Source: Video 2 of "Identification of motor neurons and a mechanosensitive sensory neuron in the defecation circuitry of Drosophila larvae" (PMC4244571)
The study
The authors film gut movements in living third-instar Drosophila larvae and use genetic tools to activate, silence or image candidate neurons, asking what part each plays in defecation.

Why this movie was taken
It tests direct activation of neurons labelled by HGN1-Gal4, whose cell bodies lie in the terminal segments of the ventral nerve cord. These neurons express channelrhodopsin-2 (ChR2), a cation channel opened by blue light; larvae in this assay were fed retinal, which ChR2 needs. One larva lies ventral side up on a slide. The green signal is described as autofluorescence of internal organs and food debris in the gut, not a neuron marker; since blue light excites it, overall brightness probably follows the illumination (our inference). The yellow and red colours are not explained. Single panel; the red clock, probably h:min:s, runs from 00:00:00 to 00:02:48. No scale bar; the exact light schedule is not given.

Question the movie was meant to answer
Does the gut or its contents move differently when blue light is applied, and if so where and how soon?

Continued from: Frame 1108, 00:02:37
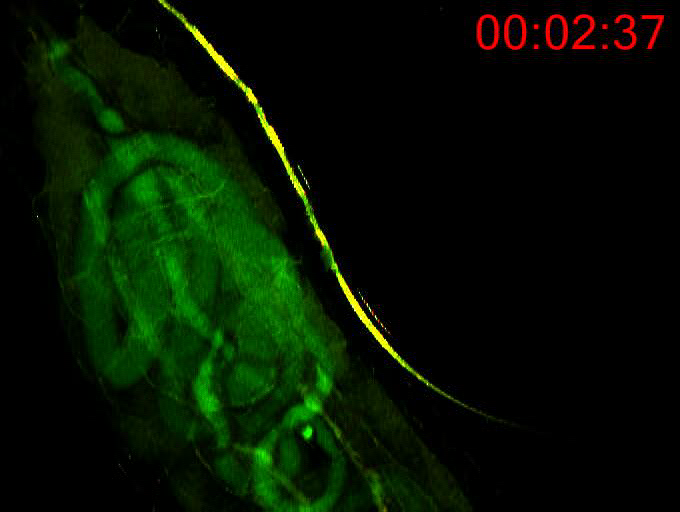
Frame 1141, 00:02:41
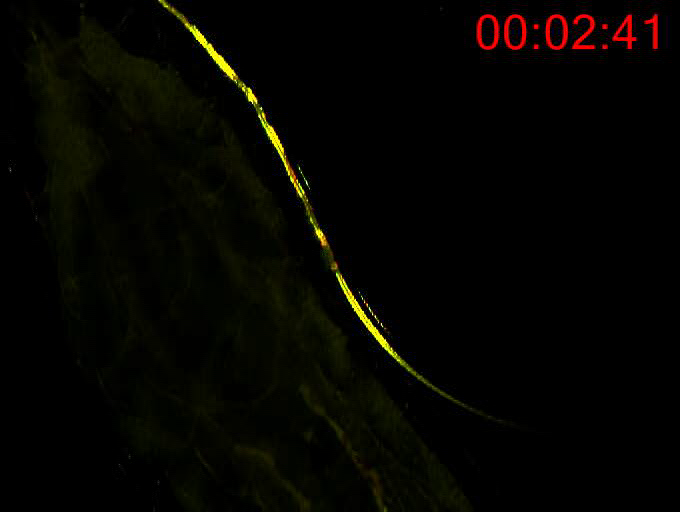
The terminal hindgut does squeeze a fourth time, but late, about ten seconds after light returned instead of three. The residue keeps its place until about clock 2:39. Between 2:39 and 2:40 the plug beside the arching loop lengthens toward the anus and a neck pinches the strand beyond it; the strand then shortens into a patch against the tip, and by 2:41 the middle has cleared, leaving plug and patch apart as in the earlier squeezes. Circular muscle has probably pushed part of the load into the rectum again. The midgut loops and body wall hold still, and nothing leaves the anus.

Gut and organ autofluorescence then disappear together at 2:41, after about twelve seconds of light, so blue light has probably gone off just as the middle emptied, and any relaxation is hidden.

Every sustained light period has now brought one squeeze of the same form, which favours a link to HGN1 drive. The threefold longer delay shows that the timing is not fixed. The shorter dark rest may have left ChR2 or the visceral muscle less ready, or a spontaneous cycle of the hindgut may set when the squeeze occurs.

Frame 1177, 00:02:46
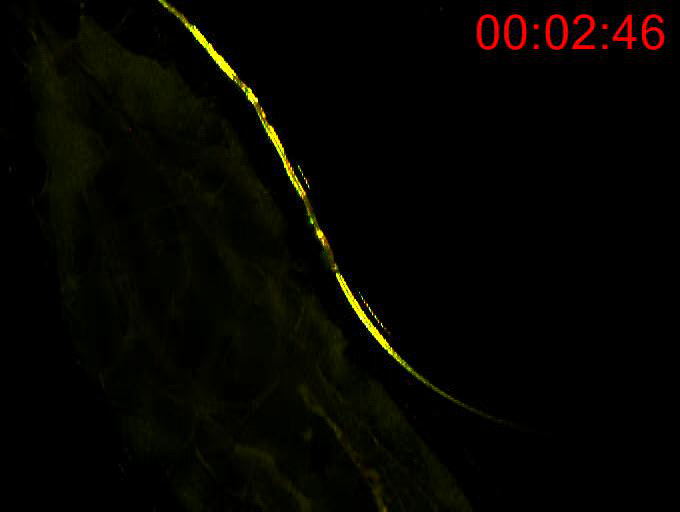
The larva stays at rest for the five seconds after the fourth light period, with the body wall and probable tracheae in place and nothing emerging from the anus. Gut autofluorescence remains weak, so blue light is probably still off, ChR2 is closed and the HGN1 neurons are back to their normal inputs.

The light went off with the load split between the plug and the patch near the tip, so this is the first clear test of removing drive at the height of a squeeze. No expulsion follows. At about clock 2:42 a point of reflected light, perhaps a tracheal branch, flashes briefly beside the hindgut where similar glints appeared around the emptying of the earlier squeezes. The hindgut wall is probably still moving for a moment in the dark, although a glint cannot show whether it is squeezing or relaxing. The residue itself is too dim to follow.

The evidence rests on the lit periods: one local squeeze in each of the four sustained ones, three early and one late, with no visible emptying. HGN1 drive probably promotes hindgut contraction, but in this larva it has not been enough for visible defecation.

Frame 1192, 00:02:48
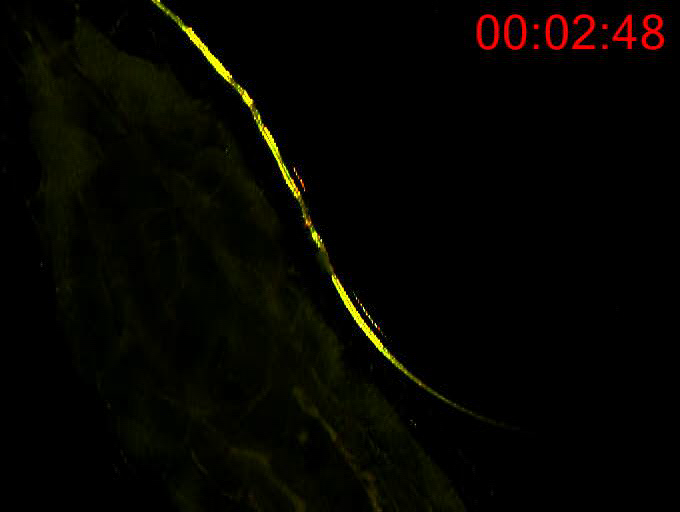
The larva stays essentially at rest as the movie ends, about seven seconds into the dark period. The body wall and internal structures shift very slightly together in one abrupt step between clock 2:46 and 2:47, then hold. This is probably a small movement of the whole animal or slide rather than visceral contraction. Gut autofluorescence remains weak, so ChR2 is probably closed, and nothing emerges from the anus, although the last squeeze had just left material near it.

The movie therefore ends without visible defecation. Its strongest evidence is the four squeezes confined to the terminal hindgut, one in each sustained light period, beginning about three seconds after light returned in the first three and about ten in the last. HGN1 activity probably promotes contraction of hindgut muscle, while expulsion seems to need something more, perhaps sphincter opening or stronger drive. Because the residue cannot be followed in darkness, and this single larva includes no ChR2-lacking or retinal-free comparison, a spontaneous rhythm or direct light response is not excluded.

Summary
In the larval hindgut, circular muscle squeezes residue toward the rectum, and expulsion also requires the anal sphincter to open. Blue light should open ChR2 and depolarise the HGN1 neurons; I inferred lit periods from the gut's autofluorescence.

A lit period of under a second at 0:00 produced no visible movement. After light returned at 0:40, the probable terminal hindgut squeezed at 0:43–0:45, dividing its residue between a plug beside the midgut loop and a patch near the anus; the middle refilled by 0:46–0:47. Light returned at 1:19 and a second squeeze at 1:22–1:23 was already refilling at 1:24–1:25. Light returned at 1:58, with the load rejoined, and a third squeeze at 2:01–2:03 was refilling by 2:04–2:05. In the fourth lit period (2:29–2:41) the residue held still for about ten seconds, then was squeezed in the same way at 2:39–2:41, just as the light went off. Midgut loops and body wall stayed still during the squeezes, and nothing was visibly expelled. In dark periods, including 0:48, 1:47, 2:27 and 2:48, the residue could not be followed.

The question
Partly answered. Gut contents move during blue light, in the terminal hindgut only. Movement begins about three seconds after light returns in three periods and about ten seconds after in the fourth, and the middle empties one to two seconds later. The frames at 0:43–0:45, 1:22–1:23, 2:01–2:03 and 2:39–2:41 show this. One squeeze in each of four sustained lit periods makes HGN1-driven contraction likely. Whether the gut moves *differently* in light is not settled, because the same autofluorescence that reveals the residue is lost in darkness (as at 0:48 and 1:47), where spontaneous contractions would be missed. They do occur: in the study's film of a normal larva, without optogenetic stimulation, the terminal hindgut shifts residue to and fro by itself, and sometimes expels it within about two seconds. One larva, without a ChR2-lacking or retinal-free comparison, also leaves a direct light response possible. No visible defecation occurred.

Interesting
1. The residue returns after squeezes (0:46–0:47, 1:24–1:25, 2:04–2:05) without visible expulsion. The sphincter probably stays shut, so hindgut contraction and sphincter opening may need separate commands. I am fairly sure of the refilling, less sure that it is backflow rather than upstream supply. Imaging labelled food and sphincter muscle together under light that does not open ChR2 would test this.

2. The first three squeezes begin to relax while light is still on. ChR2 desensitisation, a brief neural burst or an intrinsic muscle cycle could end them. The order is clear, but the cause is a guess. Recording HGN1 spikes or hindgut muscle calcium during sustained light would separate these.

3. The fourth squeeze came about three times later, after a shorter dark rest (about 24 seconds against 31 to 32). ChR2 or muscle may not have recovered: ChR2 desensitises in light and regains its full current only after prolonged darkness (PMC8362212). A spontaneous cycle could also explain it; in the study's calcium film, HGN1 neurons burst repeatedly at uneven intervals. Confidence is low, with one late response. Randomised dark intervals across many larvae, with retinal-free controls, would test it.

